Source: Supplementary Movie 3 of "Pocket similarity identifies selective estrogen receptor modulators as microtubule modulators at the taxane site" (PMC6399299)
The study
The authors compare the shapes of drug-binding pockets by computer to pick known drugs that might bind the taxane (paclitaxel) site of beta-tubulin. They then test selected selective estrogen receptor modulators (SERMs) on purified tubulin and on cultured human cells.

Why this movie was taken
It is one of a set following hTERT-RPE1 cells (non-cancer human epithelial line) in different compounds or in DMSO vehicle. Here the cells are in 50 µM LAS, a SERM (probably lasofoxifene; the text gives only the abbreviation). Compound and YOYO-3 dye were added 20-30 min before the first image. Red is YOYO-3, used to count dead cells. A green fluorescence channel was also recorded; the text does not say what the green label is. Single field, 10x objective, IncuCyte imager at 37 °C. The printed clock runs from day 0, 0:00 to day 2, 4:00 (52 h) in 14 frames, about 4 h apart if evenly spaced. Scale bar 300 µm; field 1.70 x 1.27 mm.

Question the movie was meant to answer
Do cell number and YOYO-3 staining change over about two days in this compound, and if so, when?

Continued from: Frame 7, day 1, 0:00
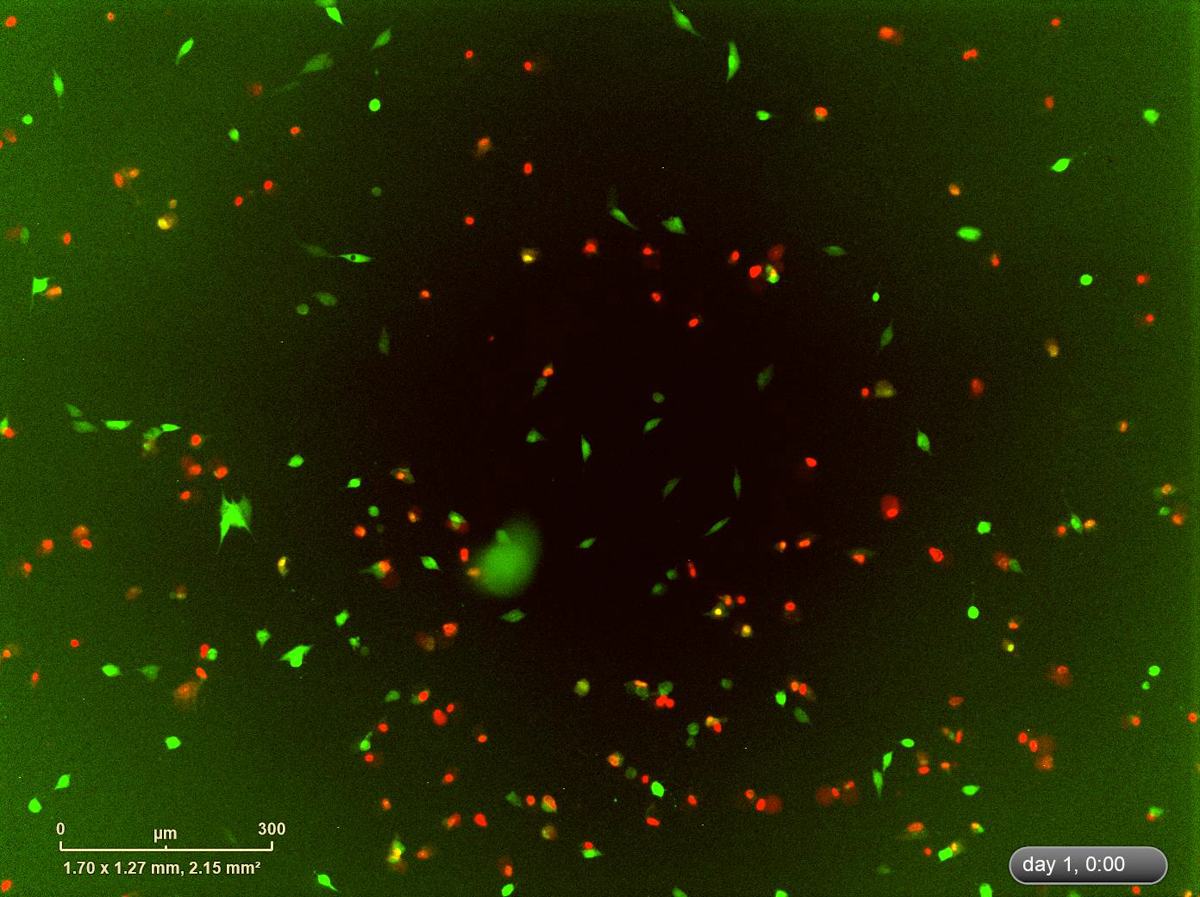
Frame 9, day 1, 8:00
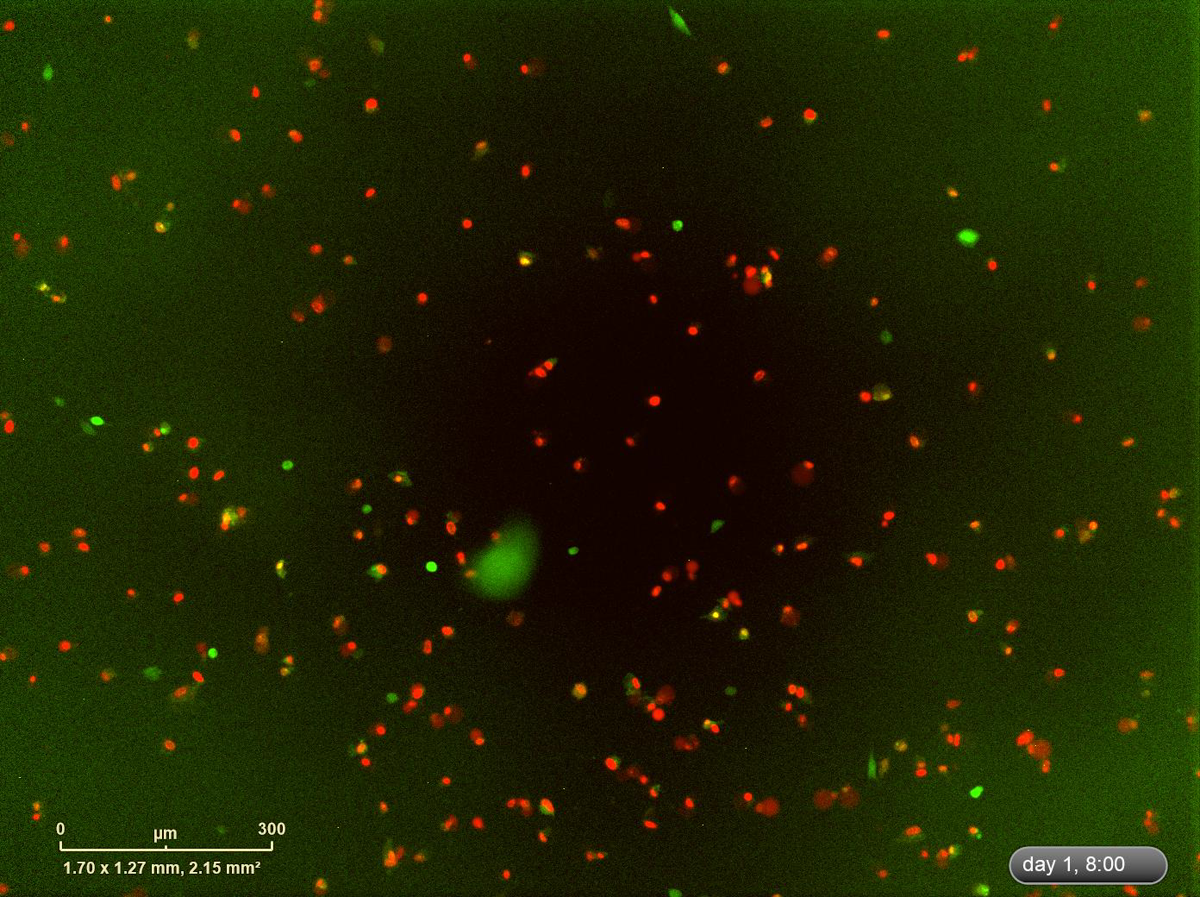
LAS has now killed nearly the whole population: most cells that were dye-free at day 1, 0:00 have lost membrane integrity, leaving perhaps two dozen without YOYO-3. The central spindles, among the last holdouts, failed in sequence. By 4:00 most had pulled in to compact bodies, and by 8:00 most of those positions held YOYO-3-positive bodies. Retraction therefore often precedes leak by roughly four hours. Apoptosis could do this, but several corpses, in the centre as elsewhere, carry a dim, round balloon beside a small, bright nucleus, so the final membrane failure looks necrotic, whether primary or secondary to apoptosis.

The large, spiky cell at left instead went from spread to a collapsed, YOYO-3-positive mass within four hours, so any rounded stage was brief or absent. Collapse of so many cells within eight hours, from spindle or spread shapes, points to general toxicity, probably lysosomal or mitochondrial, more than staggered entry into prolonged mitotic arrest. A tubulin contribution is not excluded.

Most remaining dye-free cells are compact, and a few have stayed round throughout, perhaps dying or arrested. Only isolated elongated cells persist, including one at the top edge.

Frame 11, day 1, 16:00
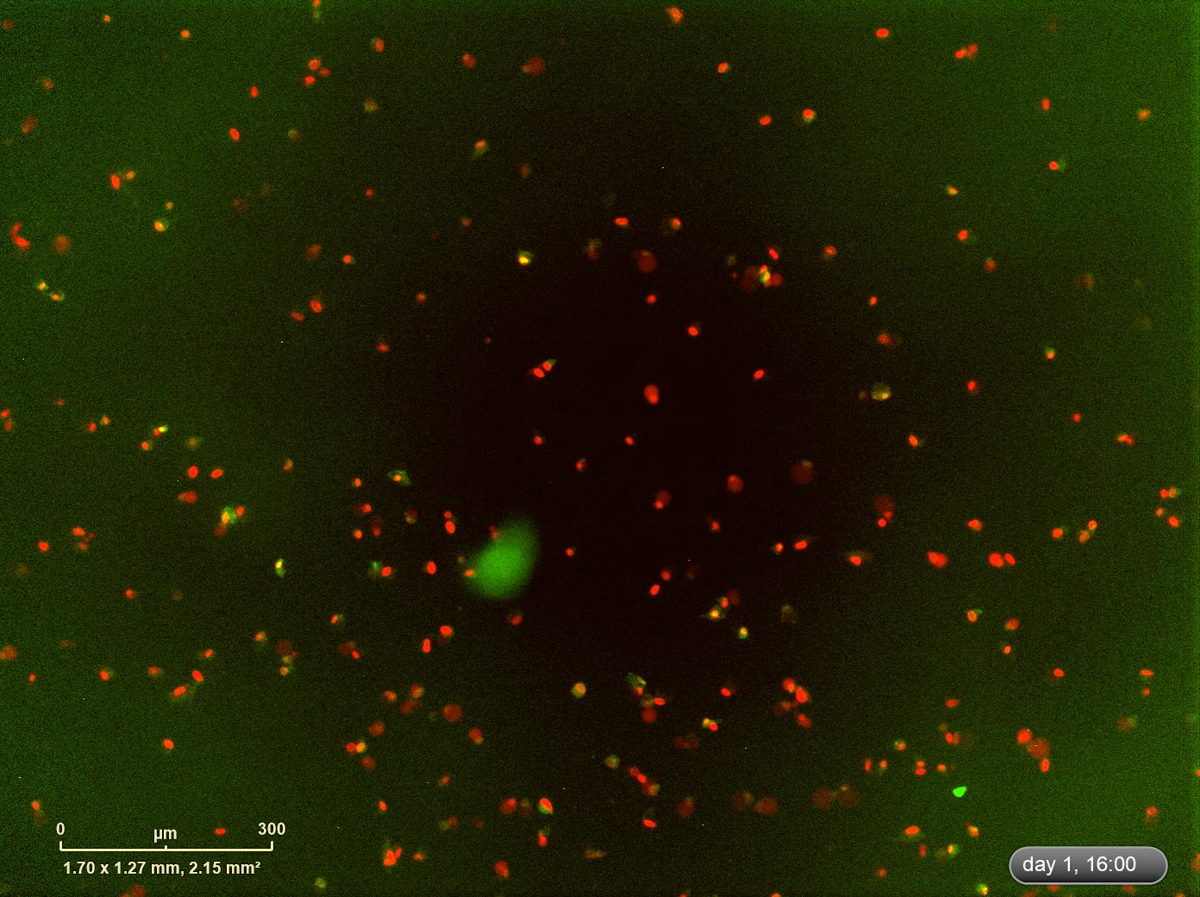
LAS has now killed essentially every cell in the field: only one clearly bright, YOYO-3-free cell remains, near the lower right, and it has shifted by roughly 20 µm relative to its neighbours and may still be crawling. Most of the other holdouts leaked by 12:00, including several compact, round cells and the elongated cell at the top edge, which went from spindle to a shrunken YOYO-3-positive body within four hours. A second spindle at lower right outlasted it but was YOYO-3-positive by 16:00. Failure from both shapes again argues against mitotic arrest as the only route, though the round cells could have been arrested.

The dead cells are now breaking down, and many older YOYO-3-positive bodies have dimmed, especially in the upper left and along the bottom. The broad, soft discs along the bottom are not swollen nuclei: they are the balloons that formed beside compact nuclei a day or less earlier. There the nucleus has dimmed to a small remnant, at first while the balloon grew brighter, which suggests that nucleic acid spreads from the nucleus into the balloon before the whole corpse fades. The YOYO-3 count peaked near 12:00 and has begun to fall without any recovery, so later counts will understate cumulative death.

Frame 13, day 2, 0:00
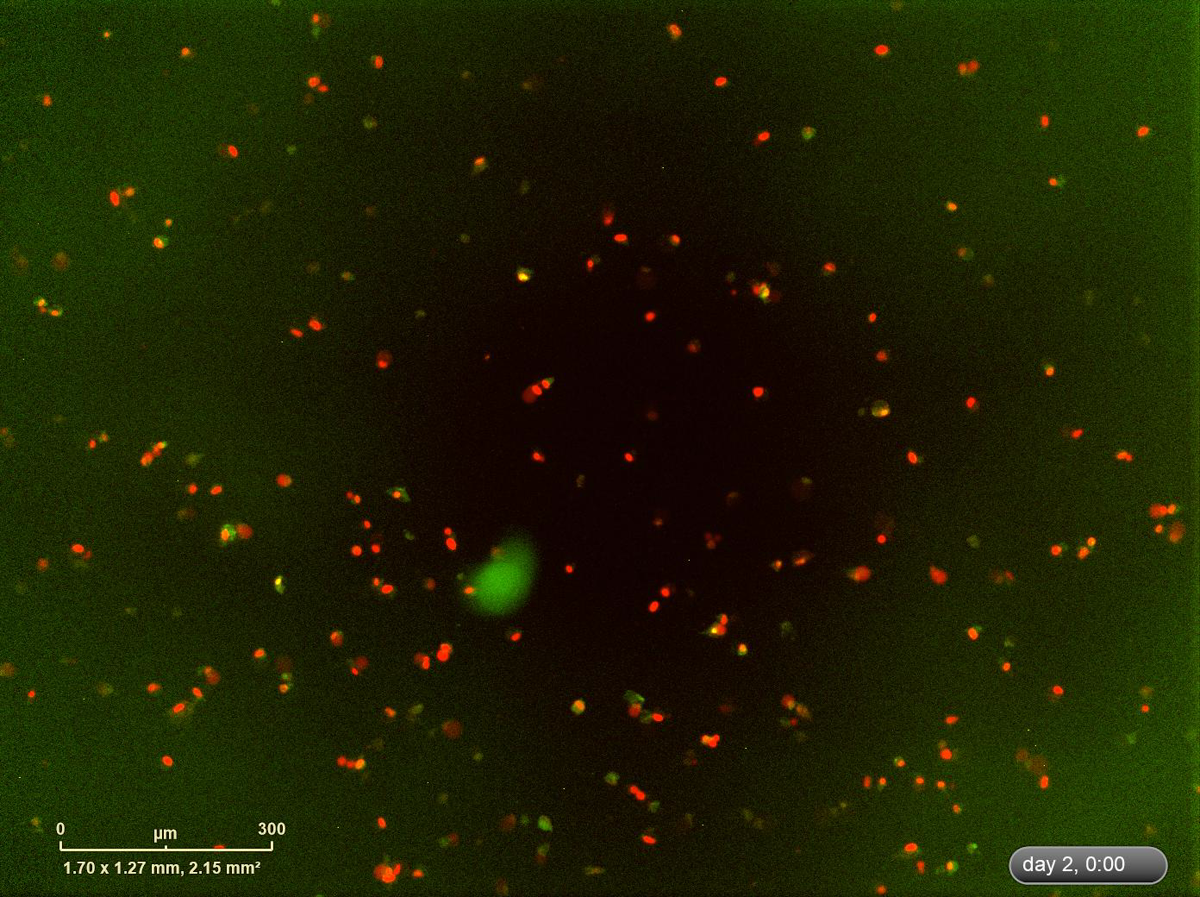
LAS has now killed the last cell that was clearly dye-free: the bright holdout near the lower right lost its cell-body signal by 20:00, leaving a small YOYO-3-positive body at its place. The whole population has thus died within two days, without regrowth.

The corpses are now losing detectable DNA, so YOYO-3-positive bodies become fewer and fainter, about a third below their peak, although no cell has recovered. Several broad, soft bodies near the centre were clear at 16:00, dim at 20:00 and barely visible by 0:00, while many small, compact ones stay bright. In one of them a compact, bright nucleus had first filled an adjoining balloon, and then both faded, as if chromatin escaped before it was lost. Swelling is not a required step, because most corpses that fade do so without widening first, and some that widen stay bright. Where YOYO-3 faded, the cell-body label generally remained in place, which argues against focus drift and favours DNA degradation, probably by nucleases, or loss of DNA or dye into the medium. Chromatin breakdown at different rates would explain the mixture. Endpoint YOYO-3 counts would underestimate total death.

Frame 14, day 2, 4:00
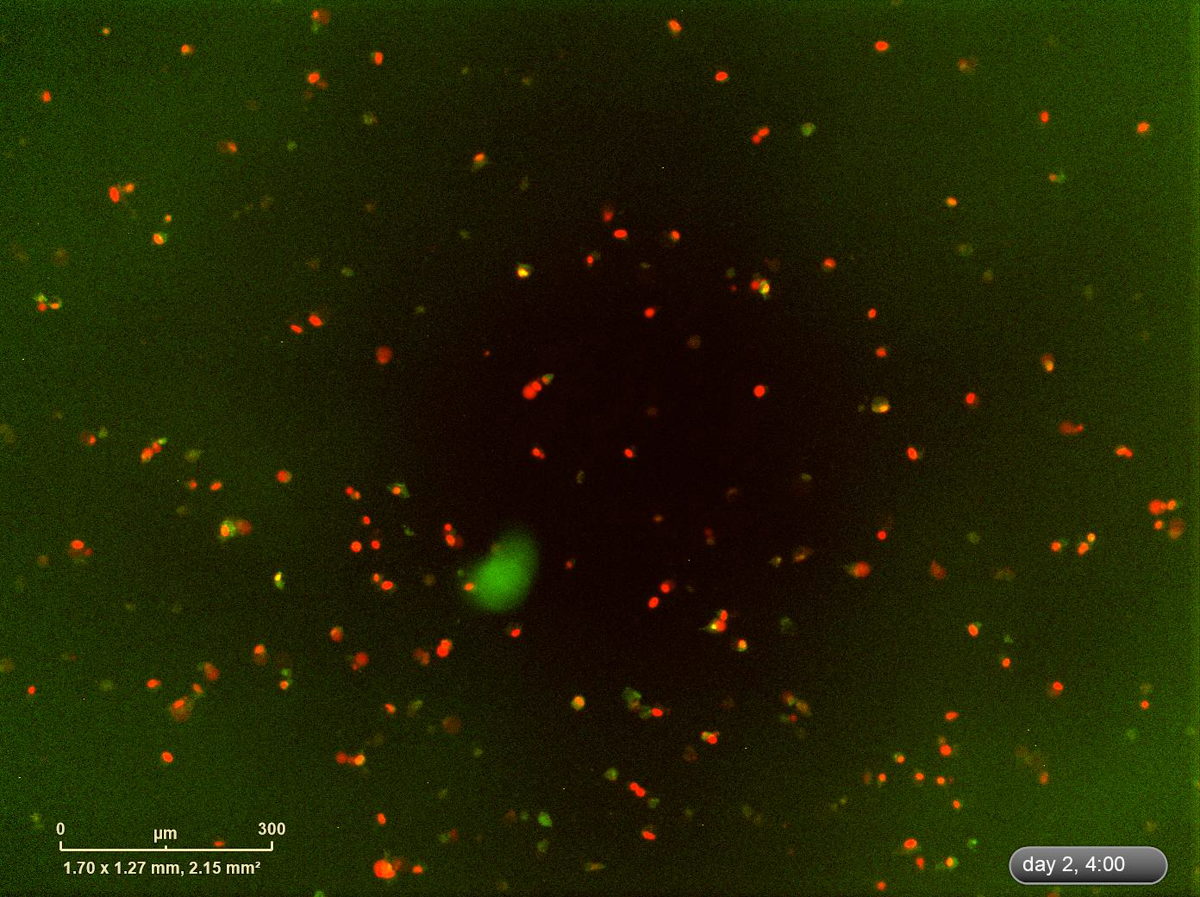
The LAS-treated population remains dead, and only the corpses are changing: no cell recovers, divides or crawls, and the remains keep their relative positions.

More dead nuclei are losing YOYO-3 signal. A tight pair at the upper right became dim and soft within four hours. A compact body toward the right edge instead grew a broad lobe beside it while staying bright, and a body left of centre likewise spread into a soft disc. These look like nucleic acid spreading from loosened nuclei into the surrounding remnant, after which nucleases or simple escape could remove it. One cell below centre lost most of its YOYO-3 while its cell-body label stayed, again favouring DNA or dye loss over focus drift. One lobe in a central cluster brightened instead, so breakdown is uneven.

Across the movie, scattered deaths by 8 to 12 hours gave way to a steep loss from 16 to 32 hours, while DMSO cells multiplied to near confluence with almost no YOYO-3 uptake. The death therefore goes with LAS. The delay, the varied shapes before death and the ballooning suggest cumulative toxicity ending in necrotic-type membrane failure. They cannot show whether tubulin binding contributed.

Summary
RPE1 cells spread by adhesion and actin-driven protrusion, and they crawl and divide using microtubules. YOYO-3 reaches their DNA only once the plasma membrane fails. About half an hour into 50 µM LAS, roughly half the cells were compact, against under a tenth in DMSO, so an early compound-linked retraction is likely. They then re-spread and became tapered, moving cells by 8-12 h, so adhesion, energy supply and motility initially worked. A few membranes had failed by 8 h, and the YOYO-3 count doubled by 12 h and again by 16 h, mostly from spread cells. At 20 h many survivors retracted into compact bodies. YOYO-3-positive bodies doubled between 20 and 24 h and then outnumbered dye-free cells; nearly all cells had leaked by 32 h. One clearly dye-free cell remained at 40 h and none at 48 h. Many dying cells swelled into YOYO-3-positive balloons beside a compact nucleus. From about 36 h, corpses faded at differing rates. The delay suggests cumulative toxicity, probably lysosomal or mitochondrial. Round cells never accumulated as a prolonged mitotic block would predict, but mitotic or tubulin-related contributions remain possible.

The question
The movie clearly answers whether and when both measures change in this field. Living cell number stays roughly level to 12 h, falls steeply between 16 and 32 h and reaches none by 48 h, with no sustained growth. YOYO-3-positive bodies number about ten at 0:00, about two dozen at 12:00, 65 at 20:00, 130 at day 1, 0:00 and 190-200 from day 1, 8:00 to 16:00. By day 2, 4:00 about 115-120 stain brightly, reflecting breakdown rather than recovery. These are approximate counts from one field. In the matched DMSO movie cells multiply to near confluence and YOYO-3-positive bodies stay below ten, so the death can be attributed to LAS treatment with fair confidence. Whether tubulin is involved is not answered.

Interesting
First, cells reach membrane failure by different routes: most early deaths come from spread cells, while many later ones retract hours before leaking. Ballooning then suggests a necrotic end. In other work, cationic amphiphilic drugs cause programmed necrosis through leaky lysosomes (PMC7793984), which LAS might share. I am fairly sure of the shapes, but not of the pathway. Ten-minute imaging with a caspase-3/7 reporter and a lysosomal-leak reporter, with and without a caspase inhibitor, would test it.

Second, dead cells lose YOYO-3 signal while generally keeping their cell-body label. Some first pass stain from the nucleus into a balloon, but most fade without widening. Escape of chromatin and nuclease digestion could explain this. The fading is clear, its cause uncertain; re-staining fixed corpses and nuclease inhibition would separate DNA loss from dye loss.

Third, cells first rounded and then recovered before dying, and neighbours died up to a day apart, with one cell surviving beyond 40 h. The early rounding could be an acute effect on adhesion or calcium, unrelated to the later killing; imaging from before drug addition would test it. Differences in drug uptake, lysosomal load or cell-cycle stage could set tolerance, which is a guess. A FUCCI cell-cycle reporter with LysoTracker and lineage tracking could relate starting state to death time.

